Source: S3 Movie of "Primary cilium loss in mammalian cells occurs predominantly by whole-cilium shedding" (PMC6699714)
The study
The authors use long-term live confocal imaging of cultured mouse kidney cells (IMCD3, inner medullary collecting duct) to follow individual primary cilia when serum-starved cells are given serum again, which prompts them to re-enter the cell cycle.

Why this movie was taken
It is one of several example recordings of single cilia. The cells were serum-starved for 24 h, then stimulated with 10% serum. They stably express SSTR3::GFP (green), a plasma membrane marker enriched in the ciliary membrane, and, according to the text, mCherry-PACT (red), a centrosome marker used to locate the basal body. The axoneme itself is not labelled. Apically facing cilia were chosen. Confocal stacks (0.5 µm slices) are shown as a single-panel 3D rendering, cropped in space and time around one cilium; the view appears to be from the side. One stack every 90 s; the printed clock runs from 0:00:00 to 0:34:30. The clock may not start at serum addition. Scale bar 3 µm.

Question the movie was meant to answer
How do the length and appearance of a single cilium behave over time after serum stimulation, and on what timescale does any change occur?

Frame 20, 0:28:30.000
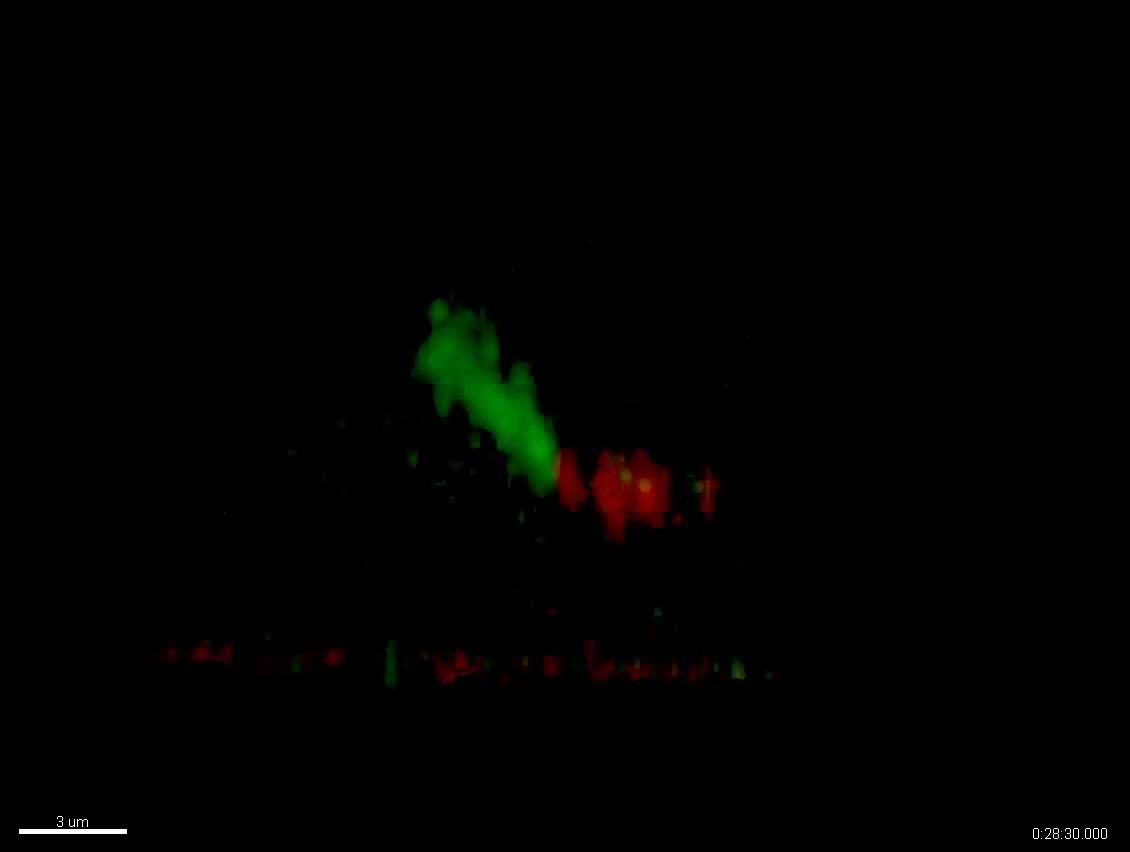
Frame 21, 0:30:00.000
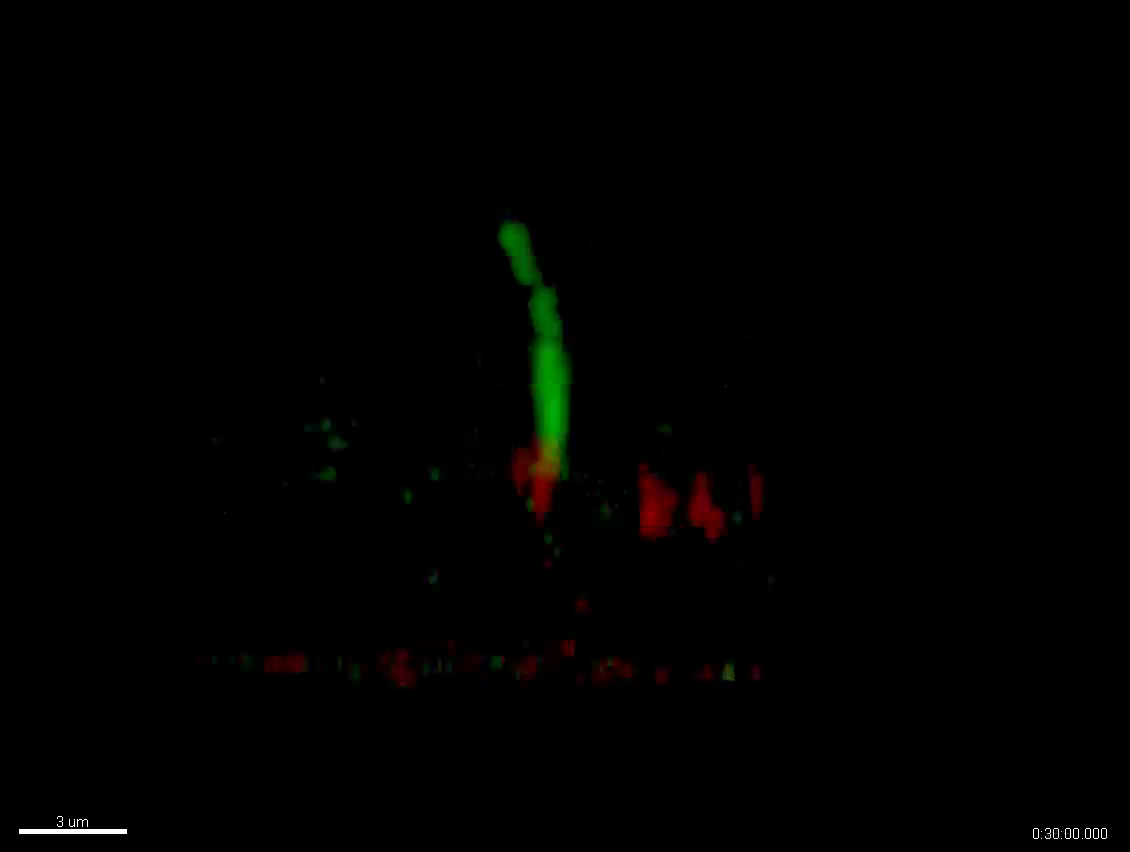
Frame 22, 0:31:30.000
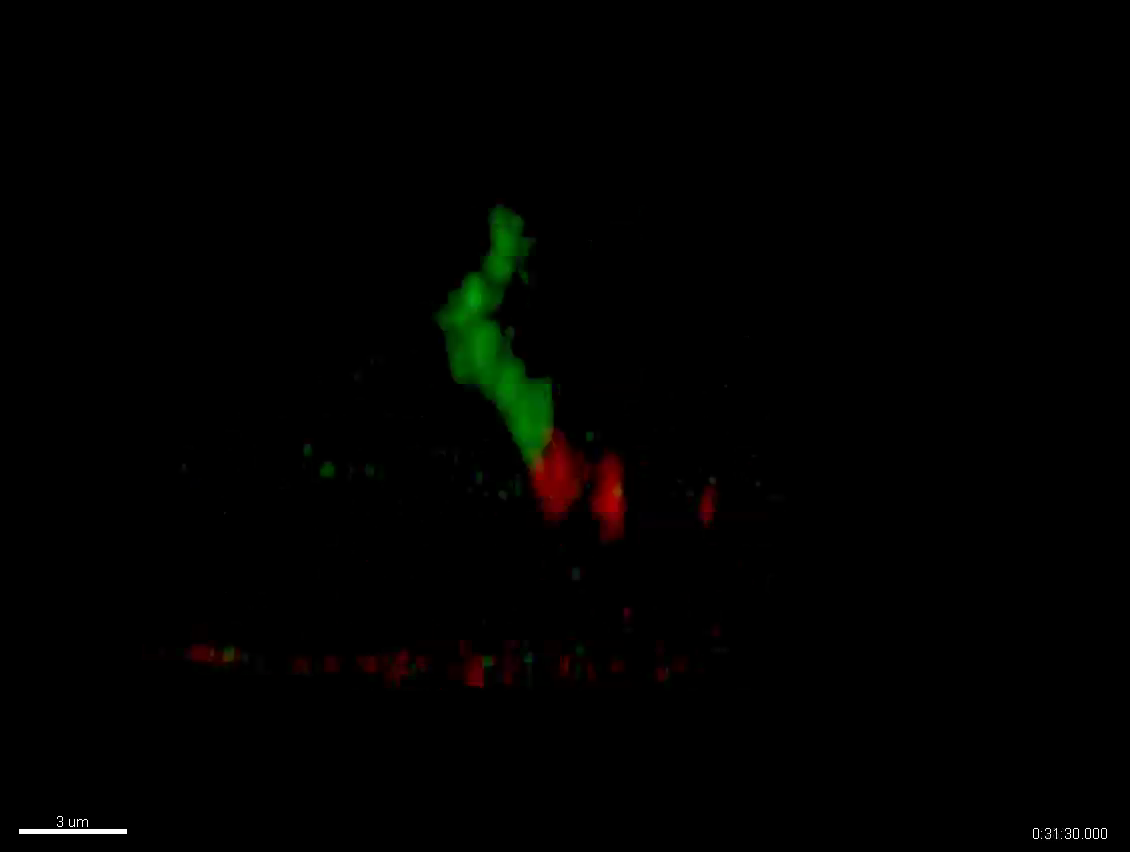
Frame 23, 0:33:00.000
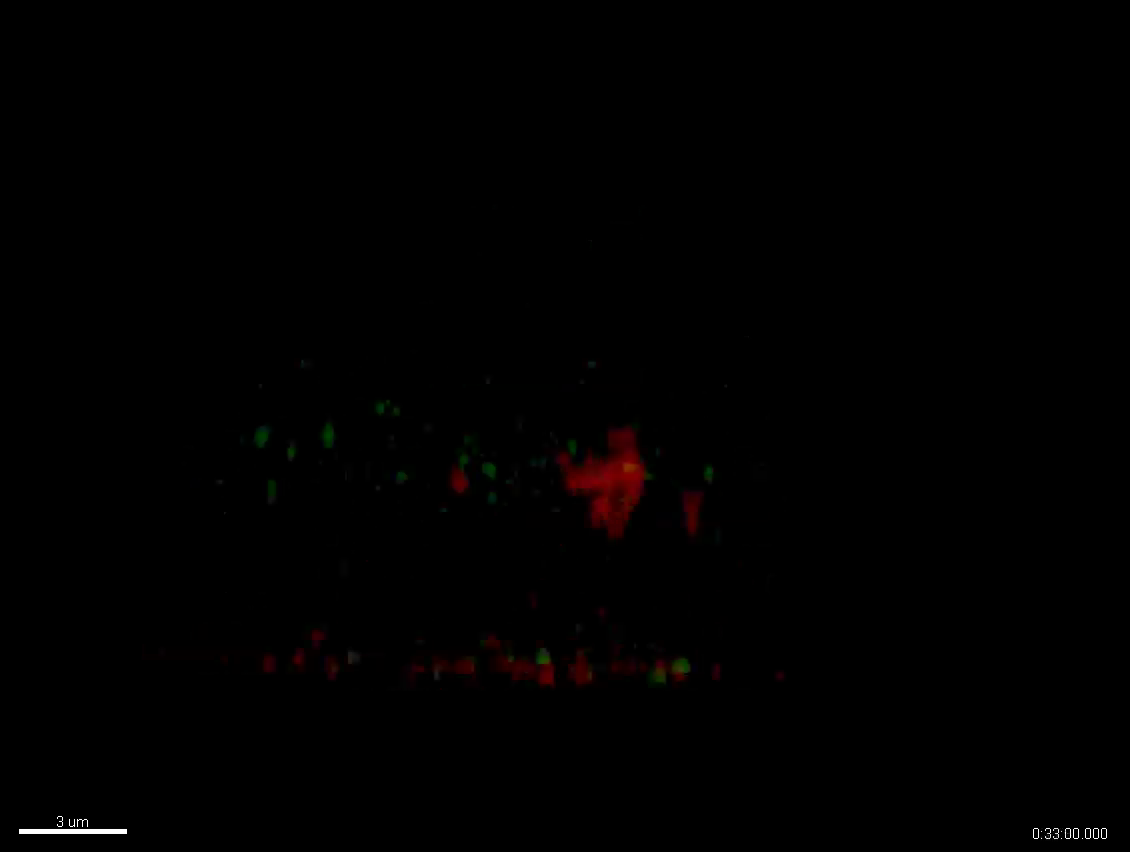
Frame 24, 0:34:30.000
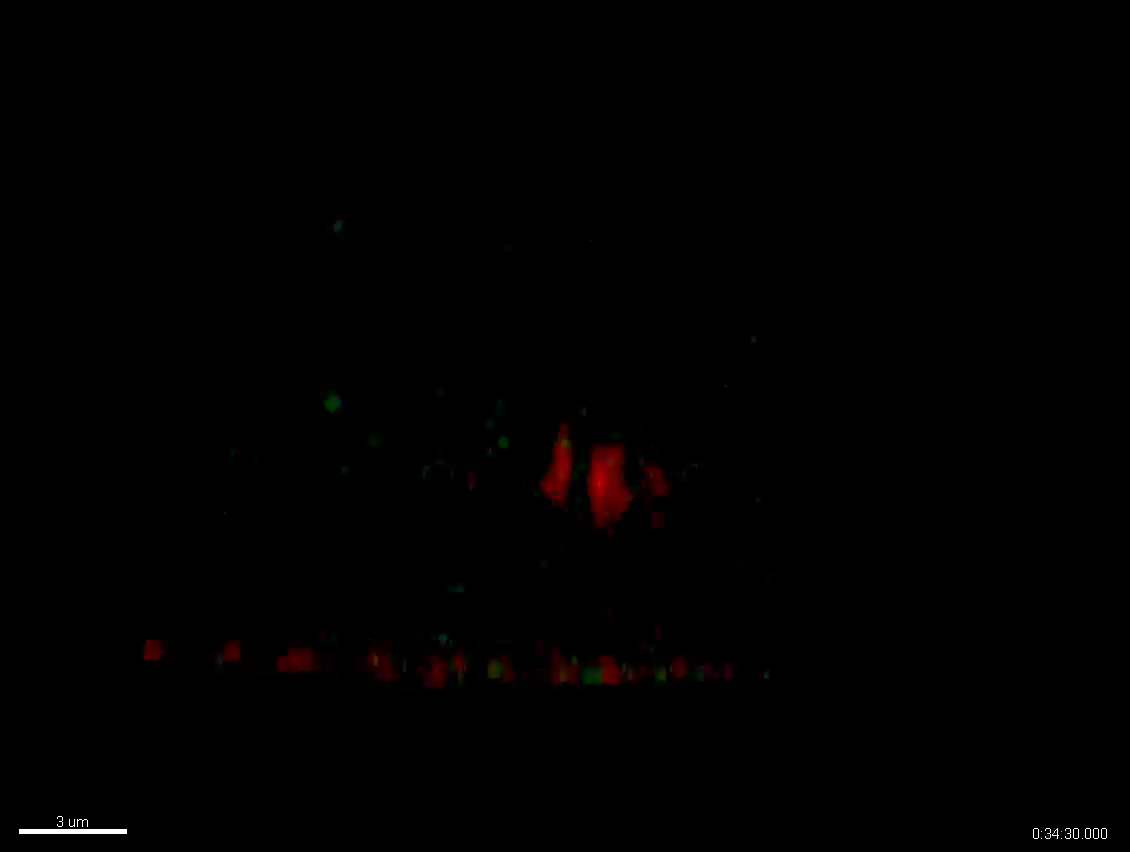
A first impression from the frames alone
The cilium disappears completely within one 90 s interval at near-full length, leaving no clear stump. In the frames, the SSTR3 membrane traces about 7.8 µm at 31:30. No shaft or clear stump is present at 33:00 or 34:30, and no sustained shortening came before. Resorption would need over 5 µm/min, so a break near the base, probably around the transition zone, fits better (inference). Neither the cut nor a freed cilium was seen. Sudden loss of only the membrane marker is possible because the axoneme is unlabelled, and leaving the crop is not fully excluded.

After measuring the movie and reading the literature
Kidney cell's cilium vanishes within 90 seconds
The membrane signal of one full-length primary cilium on a serum-stimulated kidney cell disappears between two images taken 90 seconds apart, which is the source paper's own main finding, explained there as shedding of the whole cilium.

Two things could not be tested in this movie: whether the axoneme was lost with the membrane, and where any break occurred. There is no axoneme or transition-zone label, and only a cropped rendering is available. What follows concerns one cilium.

That cilium, on a serum-stimulated kidney cell, swings and bends for half an hour and is gone in the next image. Measured as the largest green object, it is present in 22 of 22 frames at 5.1 to 8.2 µm, tending to lengthen, and is about 8 µm at 31:30. It is absent in the three remaining frames. At 33:00 the largest green object has 1.2% of the previous area and lies in the bottom background layer. Lower thresholds and eightfold gain show only specks. Red signal and background persist, so the frame was not lost or dark.

Two measurements weaken the picture. Small green specks sit on or beside red spots in all three later frames, most in the last, slightly more than at red spots without a cilium earlier. That frame is speckled throughout, so I read them as background, but a tiny stump could hide there. And several large red spots crowd the field from frame 12, so I cannot say which one is the basal body afterwards.

The other movies give the right contrasts. The starved control never drops out in 478 frames, and the gradual example shrinks slowly. The combined example vanishes between two consecutive frames with its red spot left in place. One further cilium, seen in two views, leaves its cell as a drifting cluster of spots. So two other cilia show sudden loss, and in one of them the released object is seen.

Shedding is the best explanation, at about 85%. Resorption would need more than 5 µm/min. Loss of the membrane alone remains possible, since the authors find bare axonemes in fixed cells. The first reader's guess of the transition zone is untested here. The authors find a transition-zone protein on some recovered cilia and say detachment may occur at several sites.

None of this is new. The caption of this movie calls it Instant loss in under 90 seconds, Fig 2A.3 plots it, and the paper's title states the conclusion. The paper classes 46.4% of 69 events as Instant and recovers shed cilia from the medium. A later study in the same cell type used the same category but saw no instant loss among 30 control cilia in the first two hours. The observation is real, and it and the explanation both belong to the source paper.

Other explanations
1) Loss of the membrane or SSTR3 marker alone, leaving a bare axoneme: about 8%. For: fixed acTub+ SSTR3- axonemes are a sizeable class after serum (Fig 1E-G) and the axoneme is unlabelled. Against: shed pieces contain tubulin; no burst of vesicles is resolved. 2) Cilium intact but flat, displaced or out of the crop: about 5%. For: tight crop; red spots shift sideways between frames. Against: absent in 3 of 3 frames while background and red persist in the same x-range; present in 22 of 22 earlier frames despite swinging; 0 of 478 control frames show such a dropout. 3) Very fast resorption: about 1%. Needs at least 5 µm/min, against about 0.08 µm/min for gradual events in the paper and 0.3-0.7 µm/min it quotes for Chlamydomonas. 4) Dropped frame, bleaching, focus or display error: about 1%; other signals persist, though frame 25 is rendered differently.

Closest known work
Nearest: PMC6699714 (source, opened): same movie, observation and explanation; nothing is left as new. PMC12324684 (matched passages opened): same IMCD3 SSTR3-GFP system and the same instant-loss class, raised by CCDC66 depletion; differs in that its control cilia (n = 30, 4 min intervals) mostly resorbed gradually and none were lost instantly in the first 2 h, which limits how general the source's proportions are. PMC7093003 (abstract and matched passages opened): transition-zone proteins control shedding, which it places distal to the transition zone in all cellular models; differs in studying control of the break, not live mouse kidney cilia after serum.

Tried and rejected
Dropped or dark frame, bleaching, saturation. Dim remnant (threshold 15, 8x gain). Resolved stump at the red spots (pieces of at most 54 px, about the same as at red spots lacking the cilium); a tiny one stays open. Routine rendering dropout (0 of 478 control frames). Freed cilium in frames 23-25 (not seen). Withdrawn from my first version: that the basal body is seen to remain in this movie; several red spots make that unassignable. Segmentation of S2 and S5 was confounded, so those were judged by eye.

